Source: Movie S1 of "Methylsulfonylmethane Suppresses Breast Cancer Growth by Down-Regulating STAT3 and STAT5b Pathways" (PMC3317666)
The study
The authors apply MSM, a small sulfur-containing compound found in foods, to human breast cancer cell lines and to mouse xenografts, and examine cell survival, STAT3 and STAT5b signalling, and cell behaviour.

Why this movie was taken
It is the untreated control. MDA-MB 231 cells, a triple-negative, metastatic human breast cancer line, are kept in DMEM medium without MSM; a companion movie shows cells in 200 mM MSM. Single panel, phase contrast, no fluorescent marker: grey levels reflect optical density and thickness, and rounded or thick cells look bright with halos. The methods give 10 min series at 1 frame per 5 s, taken 0-120 min after adding the compound and every 24 h for up to four days, with medium changed every 24 h. Which time point this file covers, and whether it joins several series, is not stated. The file has 691 frames but only about 146 distinct images. No clock or scale bar is visible in the frames checked.

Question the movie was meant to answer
Without the compound, what shapes do these cells have, and how, if at all, do they move relative to their neighbours?

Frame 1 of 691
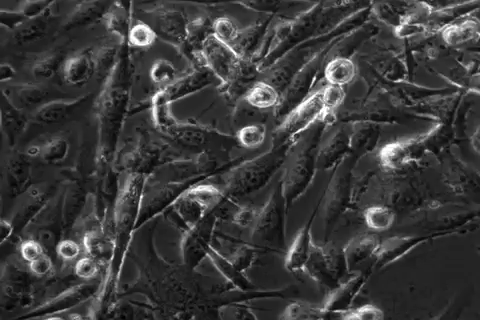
These MDA-MB-231 cells are living as a crowded mesenchymal culture in plain medium, the baseline against which MSM will be judged. Each cell grips the dish through integrin adhesions, while actin polymerisation extends its front and myosin contraction pulls in its rear. In other work this line has little E-cadherin and abundant vimentin, so neighbours are weakly coupled and tend to migrate individually, a trait linked to metastasis. STAT3 and STAT5b support survival and invasion in many breast cancers, but phase contrast cannot report their activity; the movie tests only shape and movement.

Most cells are now spread thin and drawn out into spindles, some with long tapering processes that lie across or beneath neighbours. They form loose, locally aligned bundles rather than a cobblestone sheet, which fits weak junctions and poor contact inhibition. Bare substrate remains in places, notably at lower right, so some cells still have free space beside them.

Scattered among them are rounded, thick, halo-bright cells, several in touching pairs or clusters. These could be in mitosis, newly divided, loosely attached or dying; one frame cannot separate these options. Elongation suggests polarity and motile capacity, but whether the cells actually move past one another must come from later frames.

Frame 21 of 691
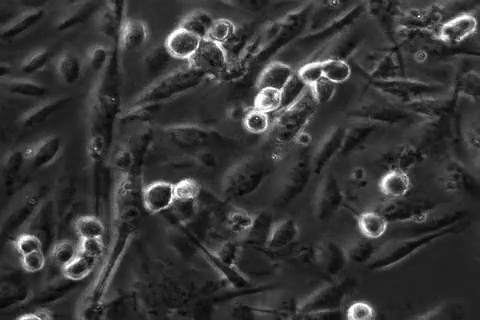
Part of this culture is weakening its grip on the dish and rearranging, while most spread cells hold their places. A large rounded cell or bulge appears beside the upper-centre cluster. A single round cell near the centre becomes a two-lobed pair, possibly by division, though a neighbour shifting into contact would look similar. Two separate round cells below it come to touch, and a bulging, thin-rimmed body then appears beside them. Lower down, a dark spindle lying alongside a thick cell shortens and thickens, then draws in its ends and becomes a smooth sphere touching that cell.

Probably, adhesion turnover and cortical actomyosin contraction pull these cells into spheres. The spindle's collapse into one smooth sphere especially suggests mitotic rounding, although detachment or blebbing remain possible. The few successive images change too much for steps of only 5 s, so real intervals are probably longer and speeds cannot be read off.

Fading of the thin lamellae is partly a focus shift, so it does not prove widespread retraction. So far, short-range regrouping of rounded cells is clearer than crawling by spindles.

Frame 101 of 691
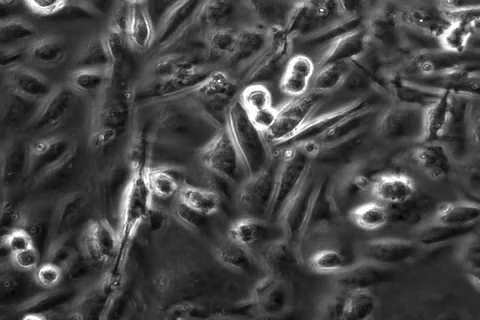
Mitosis is probably already running in this untreated culture, and many rounded cells are re-gripping the dish, so much of the earlier rounding was neither death nor permanent detachment. The large sphere in the upper cluster becomes two joined lobes early. The smooth sphere of the left-central pair holds its shape, then cleaves, leaving three bodies in a row. The cell above the central pair rounds up, narrows and is replaced by a smaller body, perhaps one daughter, which flattens. Renewed integrin adhesion and actin-driven protrusion probably replace cortical rounding as these cells lose their halos.

The two-lobed pair to the right never separates: its cleft fades into a single oval outline, which then flattens. Failed cytokinesis or one cell sliding beneath the other could explain this. Late on, a spindle nearby rounds up and becomes two-lobed, as if its contractile ring were pinching it, although no chromosomes are visible.

Crawling is now clearer. A spindle lengthens from beside a granular cell near the dispersed cluster, slides past the central pair, and its rear end draws clear of the granular cell, as expected of weakly coupled cells.

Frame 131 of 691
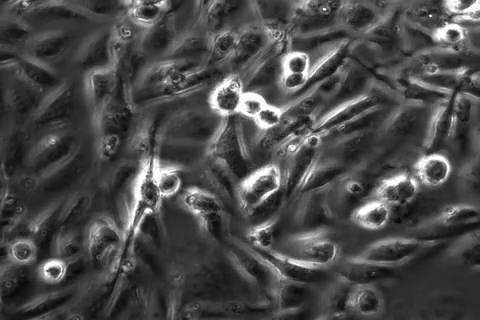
Spread cells in this untreated culture are again pulling off the dish and rounding up, while others flatten, so adhesion is turning over cell by cell. The granular cell beside the central pair stays low for most of the interval, then abruptly contracts into a thick, halo-bright body touching the pair. A dark, spread cell at right becomes spherical more gradually. Both fit mitotic rounding, in which integrin adhesions loosen and cortical actomyosin stiffens, but neither has divided, and the first cell's granularity also leaves stress possible.

The broad spindle below the pair keeps its shape until the end, then disappears as a thick body forms near its lower end. Probably its adhesions gave way and myosin drew it in, although a neighbour could have thickened there.

The likely dividing pair now has a sharper cleft, supporting cytokinesis, but neither half has spread. A rounded cell lower down does flatten, drawing out into an elongated form with a long, curved process.

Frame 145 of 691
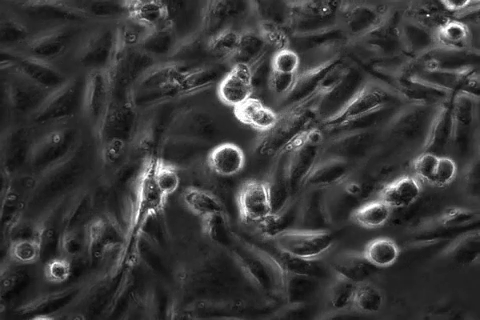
Cell division now explains at least part of the rounding in this untreated culture. The right-hand cell, which had rounded up gradually, first notches and then cleaves into two similar, touching halves. That sequence fits cytokinesis, with an actomyosin ring pinching the middle, so its earlier rounding was very probably mitotic.

Two more cells round up. The tapered cell below the granular one narrows, then releases its ends and becomes a smooth sphere. A spindle at lower right shortens, thickens and also becomes spherical. Both are probably entering mitosis, although neither has divided.

In the likely daughter pair, the lower cell loses its halo and begins to elongate while its sister stays round, as expected when daughters regain adhesion at different times.

The long-rounded central pair instead crowds together and looks crumpled, possibly blebbing or dying. In other cells, furrowing takes minutes, so these few images again suggest intervals well beyond 5 s.

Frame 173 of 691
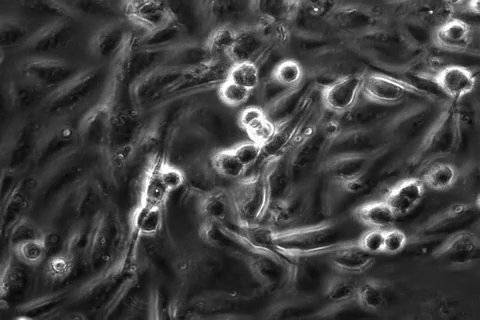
Several rounded cells complete cytokinesis, confirming that much of the rounding in this untreated culture is mitotic. Both spheres I flagged as probably entering mitosis hold their shape at first, then abruptly become paired daughters: the formerly tapered cell yields an elongated, bent pair that soon rounds up in contact, and the lower-right cell yields two equal, touching spheres. The granular cell also becomes two similar lobes, so division now seems likelier than the stress I suggested.

Daughters meanwhile re-adhere unevenly. The lower sister of the earlier upper pair flattens out of sight, and one right-hand daughter probably does the same. New cells round up too: an upper-right spindle shortens into an oval, then cells to either side of it and one on the long left-central process thicken, perhaps entering mitosis.

The long-rounded central pair briefly looks like one cell stacked on the other, then reappears as two lobes. That suggests weak attachment and shifting rather than renewed spreading.

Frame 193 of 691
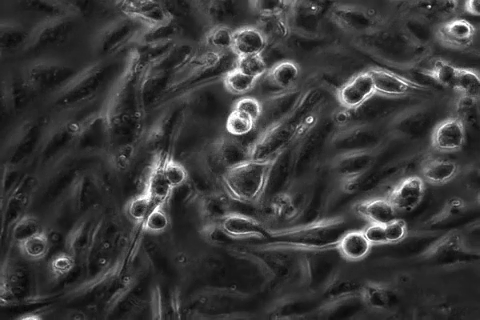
The cells I flagged as perhaps entering mitosis now divide, so rounding here repeatedly ends in cytokinesis. The round upper-right cell becomes two lobes first. The cell on the left-central process then yields two round daughters on either side of it. The teardrop cell becomes a sphere and, at the very end, lengthens and furrows, probably as its actomyosin ring starts to pinch.

The formerly tapered cell's daughters lose their halos and flatten out of sight, consistent with renewed adhesion, whereas the granular cell's two daughters stay round and in contact. Meanwhile, cells round up above the upper cluster, at the right, and beside the lower-right daughters, where the new sphere appears joined to a long process, perhaps a remnant of its attachment.

Late on, a triangular cell and a tadpole-shaped cell emerge below the central pair. Their sharp margins suggest contraction against a few remaining adhesions, but neither has rounded. The central pair shifts sideways without spreading, so it still seems loosely held.

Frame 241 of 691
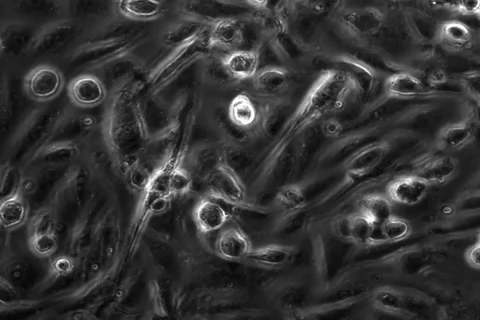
The culture is passing through a full cycle of mitosis and re-adhesion, and one spindle crawls. The teardrop cell finishes cleaving early, and its daughters then flatten and curve away. The sphere beside the lower-right daughters and the round right-hand cell split in two, then lose their halos, as expected when integrin adhesions reform and cortical tension falls. The sphere above the upper cluster probably divides too, and much of that cluster then disperses by flattening, although one bright, granular cell there stays round.

Contraction does not always lead to division: the triangular cell briefly becomes oval, then spreads into a spindle. The tadpole cell instead withdraws its tail and becomes spherical, without dividing yet. Late on, two cells at upper left and one at the left edge round up, probably entering mitosis.

The spindle right of the central pair barely moves at first, then advances toward the teardrop cell's daughters, its front broad and its rear drawn into a tail, probably by actin protrusion and myosin-driven retraction. The central pair collapses into one compact, very bright outline, so stacking or dying is likelier than healthy division.

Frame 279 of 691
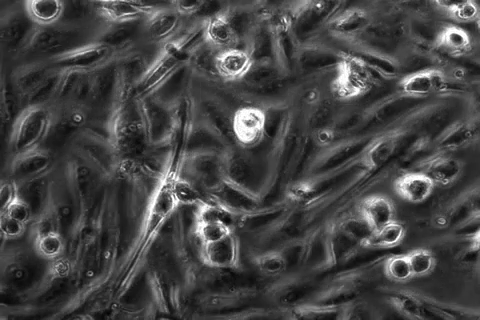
Mitosis continues across the culture, confirming most of my earlier predictions. Both upper-left spheres cleave almost together, making a row of four daughters that soon lose their halos and flatten, consistent with renewed adhesion. The left-edge sphere divides late. At lower right, a newly rounded cell goes from oval to sphere, holds that shape, then becomes two touching daughters. The tadpole-derived sphere also becomes lobed, probably by division, although the crowded cell beneath obscures its outline.

The crawling spindle instead stops and abruptly pulls its long tail into a thick, granular body near the teardrop cell's daughters. Probably its rear adhesions released under myosin tension. It stays rounded for most of the interval, then turns ragged. Re-spreading, blebbing or an obscured division are all possible, so retraction alone does not show directed migration.

The central pair drifts slightly and looks briefly lobed again, but never spreads, so it still seems poorly attached and possibly dying.

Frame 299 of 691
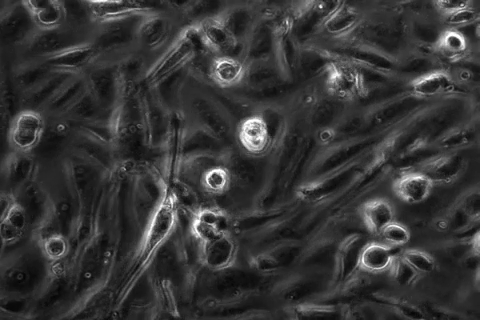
Mitotic rounding and re-adhesion keep turning over among these untreated cells. The oval cell at the left edge first loses its tapered outline and becomes a smooth sphere, then at the end lengthens and notches at its middle, as if an actomyosin ring were starting to pinch. The sphere at the upper-left corner also indents, probably dividing.

The lower-right daughters soon lose their halos and splay into flattened lobes, consistent with renewed adhesion. A sphere appears abruptly beside them, probably a neighbouring spindle rounding up. Another appears below the central pair only at the end, as a straight-edged process there vanishes. That fits sudden release and contraction, though a loose cell could have settled there.

The former crawling spindle loses most of its thickness and fans out, which favours re-spreading, although its ragged edge leaves damage possible.

The central pair reopens into two clear lobes, turns, then compacts again. It is still two bodies, so the single outline I reported was not fusion or loss of one cell, but it never spreads.

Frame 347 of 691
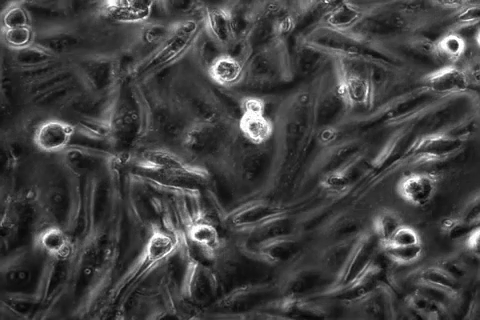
Division, spreading and probable cell death now run side by side in this untreated culture. The notched left-edge cell finishes cleaving early, and its daughters soon flatten; another cell beside them rounds up only at the end. At the upper-left corner a different sphere forms, holds its shape, then becomes two touching daughters, and the lower-right sphere probably divides too.

The sphere below the central pair does not divide. It quickly loses its halo, and a broad, thin body spreads in its place, then tapers into a thick spindle, probably through renewed adhesion and actin protrusion. Its rounding was apparently temporary. The neighbouring spindle instead loses its long upper process and shortens into a teardrop, as expected when adhesions release under myosin tension.

The central pair stretches into a dumbbell, recompacts, then shows one large crumpled body with small bodies whose positions change. Blebbing or fragmentation now makes dying likelier, although a stacked view could hide the second cell.

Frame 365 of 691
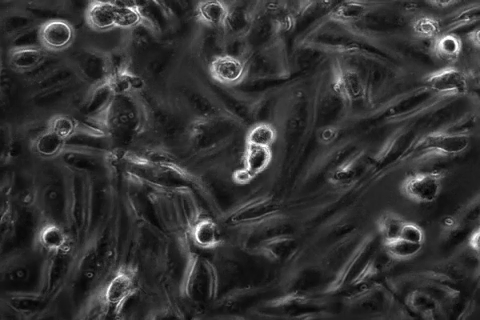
One cell now migrates through its neighbours in this untreated culture, the clearest translocation so far. The teardrop cell, which had already lost its upper process, stays put briefly, then its body slides two to three body widths down along the remaining process. That order fits rear adhesions releasing first, then myosin tension drawing the body toward an anchored front, with weak cell junctions offering little restraint.

A spindle at upper left instead shortens abruptly into a sphere, shifts toward its lower end, then loses its halo and becomes irregularly lobed. It may be re-spreading or blebbing; division is not clear.

The cell newly rounded at the left edge cleaves early, and the lower daughter loses its halo first. The upper-left daughters flatten out of sight as a larger sphere appears nearby, probably a neighbour entering mitosis.

The central pair compacts, then unfolds into two sizeable bodies plus a smaller one. Stacking had therefore hidden the second cell, so fragmentation is less certain; the small body could be a bleb or fragment.

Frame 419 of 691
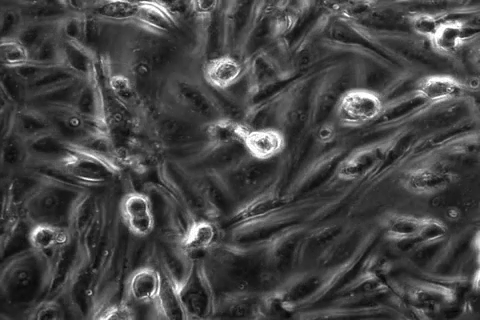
One cell now shows the whole mitotic sequence in this untreated culture, from spread to divided. A diamond-shaped cell beside the place the teardrop cell left narrows, abruptly becomes a sphere, holds that shape, then cleaves into two lobes. A thin strand briefly runs from the sphere, probably a retraction fibre left where adhesions still held. The upper-left sphere also divides, and its daughters soon flatten, as do the lower-right group and a thick cell above it.

The former crawling spindle, right of the uppermost round cell, thickens, then pulls into a sphere and enlarges, probably entering mitosis, although it rounded and re-spread once before.

Migration continues but slows. The teardrop cell keeps sliding the same way for about one more body width, in ever shorter steps, until only its trailing end remains in view. A long spindle left of the central pair appears to withdraw its right-hand process, shift left as a thick body, then re-spread, although crowding makes its identity uncertain.

The central pair tumbles and ends compacted, trailing beaded material. That again favours blebbing or death, with little adhesion.

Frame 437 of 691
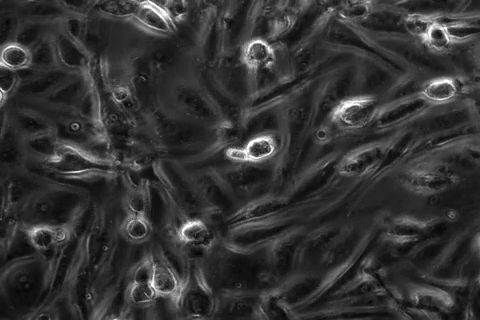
Cytokinesis is giving way to separation and re-adhesion in this untreated culture. The lobes from the formerly diamond-shaped cell pull apart early, leaving a narrow connection that is probably an intercellular bridge. The upper daughter then loses its halo and elongates while its sister stays round. The round cell below them becomes two lobes and dims, probably by division, though a crowded neighbour overlaps it. At the left edge, a cell smooths into a sphere, perhaps entering mitosis.

The enlarged sphere I expected to divide instead shrinks, then becomes tapered without a furrow, so temporary rounding and re-spreading now looks likelier. The uppermost round cell barely shifts at first, then moves about one body width away from the central pair while still round; weak attachment or drift could explain this as well as crawling.

The central pair's beaded trail resolves into a smaller, smooth lobe that swings around the main body. It could be the shrunken partner or a large bleb; neither body spreads.

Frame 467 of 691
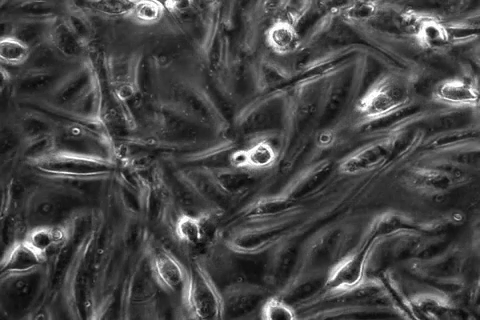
Daughters re-adhere while three thick cells shift toward the right, so movement here is cell by cell. The uppermost round cell leaves its place early, then drifts more slowly, about one body width in all, still spherical and undivided. The tapered cell right of the central pair, which I first expected to divide, lengthens, holds, then moves late by most of a body length; this supports re-adhesion and crawling. The thick cell beyond it also shifts and elongates. Nearby spread cells and the central pair barely move, arguing against simple field drift.

The remaining round sister of the diamond-shaped cell flattens early, as do the small lobes below it. Other cells contract: a bottom-edge cell rounds up early, a top-edge spindle late, and a lower-right spindle suddenly thickens at one end, probably by releasing adhesions under myosin tension.

The central pair's small lobe repeatedly vanishes and reappears, consistent with tumbling or blebbing, still without spreading.

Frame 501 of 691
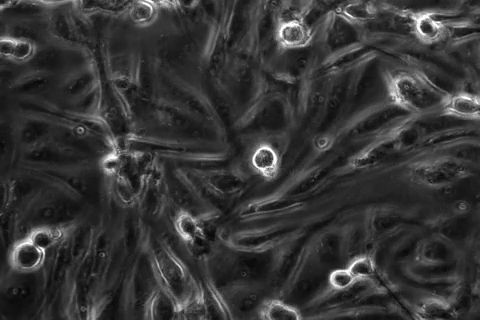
Another spindle's retraction proves to be mitotic: the lower-right cell quickly withdraws its long curved process, becomes a sphere, holds that shape, then cleaves into two daughters that begin to separate. I had attributed its thickening only to adhesion release; mitotic rounding now explains it better. The left-edge sphere divides early, and a teardrop cell at lower left rounds up beside a smaller round body, possibly entering mitosis.

Movement comes from detachment and re-gripping of single cells. The tapered cell right of the central pair advances about one body width, trailing a ragged rear, then broadens against its neighbour, consistent with rear release followed by renewed spreading. The spindle above the pair loses its long lower-left process and shifts the opposite way, probably by myosin-driven rear retraction. Late on, the left spindle abruptly collapses toward its inner end, leaving a small bright body beside a granular patch; re-spreading or damage are both possible.

The central pair's small lobe swings around the larger body, still without spreading.

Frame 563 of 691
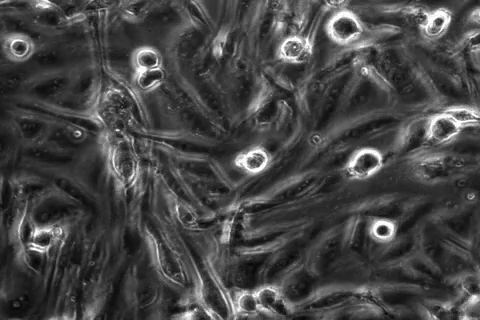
This untreated culture keeps cycling through mitosis, and one cell shows most of the sequence. In the upper left, a spread cell rounds up early, holds as a smooth sphere, then cleaves late into two touching daughters, as expected when mitotic cortical tension gives way to an actomyosin furrow. The lower-left cell I flagged as possibly mitotic also divides, and its daughters lose their halos and flatten, re-adhering. One lower-right daughter seems to flatten out of sight while its sister stays round.

The narrow spindle right of the central pair thickens, then becomes a sphere with a ragged knob, perhaps residual attachment or a bleb, without dividing. A cell near the top rounds up only late.

The tapered cell draws back from its right-hand neighbour and flattens, so its advance was not sustained. The collapsed left spindle probably re-spreads: a bright, rounded body appears there, then thins and lengthens, making lasting damage less likely. The central pair drifts slightly, its small lobe disappearing and reappearing on the other side, still without spreading.

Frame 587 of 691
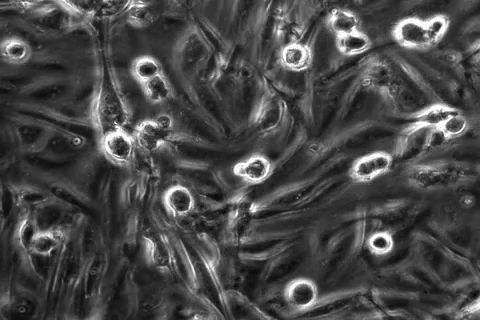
Mitotic rounding now sweeps through the left-hand bundle of this untreated culture, while cells that rounded earlier divide. A tapered cell there shortens into an oval and then a sphere. The long cell below it stays spread at first, then quickly contracts through spindle and teardrop forms to a sphere. Adhesion loosening and rising cortical tension probably drive both, but neither has divided. Between them, a rounded body emerges and becomes ragged with a small attached sphere, so blebbing, damage or an irregular division are all possible.

The thick cell at the right edge cleaves first, and the sphere near the top follows, notching before it splits. The sphere with a ragged knob, which I reported as not dividing, now lengthens and may be starting anaphase or cytokinesis. In the upper-left pair, the lower daughter loses its smooth outline and elongates, probably beginning to re-adhere while its sister stays round. The central pair still does not spread.

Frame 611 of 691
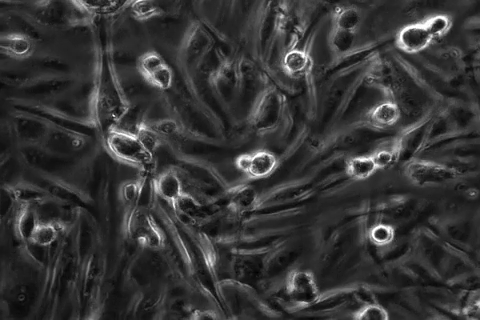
Mitosis resolves in part of the left-hand bundle and at the bottom of this untreated culture. The lower left-bundle sphere holds its shape for over half the interval, then bulges and separates into two bodies that quickly lose their halos. The bottom sphere splits at about the same time, and its daughters become irregular. Both sequences fit cytokinesis followed by renewed adhesion. The pair near the top also flattens. By contrast, the bundle's upper sphere, which I expected to divide, lengthens into a broad oval without a clear furrow, so re-spreading looks likelier.

At the right, a spindle withdraws its processes, slides left about two body widths and becomes nearly spherical, probably as adhesions release under myosin tension; mitotic entry is possible. The cell below it changes from a dumbbell to three lobes, then two unequal ones, so blebbing or abnormal division now competes with normal cytokinesis.

The upper-left daughters round compactly together again, so the re-adhesion I inferred did not last. The central pair still does not spread.

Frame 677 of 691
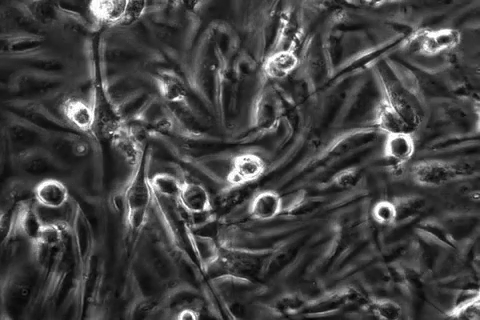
Mitotic exit and new rounding proceed together in this untreated culture. At upper right, the large lobe of the bright doublet cleaves early into two bodies that lose their halos and flatten, while the smaller partner stays thick. The upper-left daughters re-adhere too, and the two unequal bodies at right flatten into the bundle, making division likelier there than blebbing. The nearly spherical cell above them widens and spreads against its granular neighbour without dividing, so its rounding was apparently temporary.

Four spread cells then contract into spheres: one beside that cell, trailing a thin process, one at left, later a spindle below the central pair, and last a cell beside the still-rounded left-bundle daughter. Cortical tension probably rises as adhesions loosen for mitosis, but none has divided.

The left bundle's broad oval stays thick, then late appears across the long process as a rounded body, leaving granular material behind. If it is the same cell, the re-spreading I expected was wrong, and abrupt adhesion release likelier. The central pair still tumbles without spreading.

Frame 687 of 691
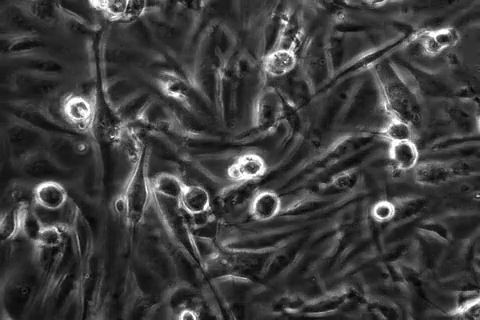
Adhesion release still reshapes single cells here while most of the culture stays put. At right, the cell that had spread against its granular neighbour holds at first, then quickly contracts into a small rounded body pressed on the sphere below, with thin strands still running from it. Its re-spreading was therefore short-lived. Probably its integrin contacts let go under myosin tension, leaving the strands where adhesions held. An unequal division of the sphere is less likely, because the sphere keeps its size as the spread cell's outline disappears; it only shifts down and becomes slightly oval, without a furrow.

The body beside the long left process loses its ragged edge and becomes a smoother sphere with a small attached bleb or fragment, favouring contraction over re-spreading. The other three newly rounded cells remain undivided, which fits a mitotic hold but does not prove it. The central pair's small lobe shifts again, still without spreading.

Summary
These untreated MDA-MB-231 cells live as a crowded, loosely aligned mesenchymal culture, in which each cell adjusts its own grip on the dish. At frame 1 most are thin spindles, with scattered rounded cells. Rounding, division and re-spreading then recur throughout. One smooth sphere has cleaved by frame 45, and divisions follow to the end, with clear spread-to-sphere-to-daughters sequences at frames 365-419, 467-501 and 501-563. Probably integrin adhesions loosen and cortical actomyosin stiffens for mitosis, a contractile ring divides the cell, and the daughters re-adhere, often unevenly. Some spheres re-spread without visible division (frames 299-347, 419-437). Spindles crawl or retract in short bursts (frames 193-241, 347-419, 437-501, 587-611). A central pair stays round, tumbling and possibly blebbing, without spreading. Real times are uncertain, but no splice is evident among the 145 or so distinct images. Seven well-followed cells went from rounded to cleaved in four or five image steps. If that takes about an hour, as mitosis did in control HeLa cells (PMC5650293), the images lie very roughly 12-15 minutes apart and the file spans a day or more. STAT activity is not visible.

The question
Without MSM, most cells are elongated spindles or flat, irregular cells with long processes, alongside rounded cells that are often mitotic (frames 1, 173, 501, 687). They do move relative to neighbours, but individually and intermittently. The clearest case is the teardrop cell, which slides two to three body widths between frames 347 and 365, then about one more, slowing, until it largely leaves view. Another spindle can be followed from about frame 193 to 563: it crawls, contracts to a sphere, re-spreads, rounds again, crawls on and draws back, without visibly dividing. No coordinated sheet migration appears. The movie answers the shape question clearly but movement only partly: crowding, rounding and large changes between images obscure identities, and true speeds cannot be calculated. It shows no MSM effect by itself, and does not test invasion.

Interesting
First, some rounded cells re-spread without visible division. This could be temporary adhesion loss, a brief amoeboid-like state or failed mitosis. In HeLa cells, partial loss of adhesion in interphase drives actomyosin-dependent rounding that resembles mitotic rounding and also leaves retraction fibres (PMC10165398), so shape alone cannot tell them apart. I am fairly confident of the shape change, but not of the cause. Live histone, actin and cell-cycle reporters with known intervals would separate these options.

Second, some cells stay round for very long while neighbours spread: the central pair from early frames to frame 687, and one lower-right daughter from its birth near frame 495 to the end, after its sister flattened. They could be dying, arrested or surviving with poor adhesion, as in anoikis resistance. The failure to spread is clear, but viability is unknown. Annexin V, a membrane-impermeant dye and a caspase reporter, followed by replating, would test it.

Third, sister cells often re-adhere at different times (frames 131-145, 419-467, 501-563). This may reflect unequal inheritance of adhesion or cortical components, or simply local crowding. I am confident that it recurs, but its cause is a guess. Paxillin and actin reporters in many sister pairs, on isolated uniform micropatterns versus crowded dishes, would distinguish inheritance from surroundings.

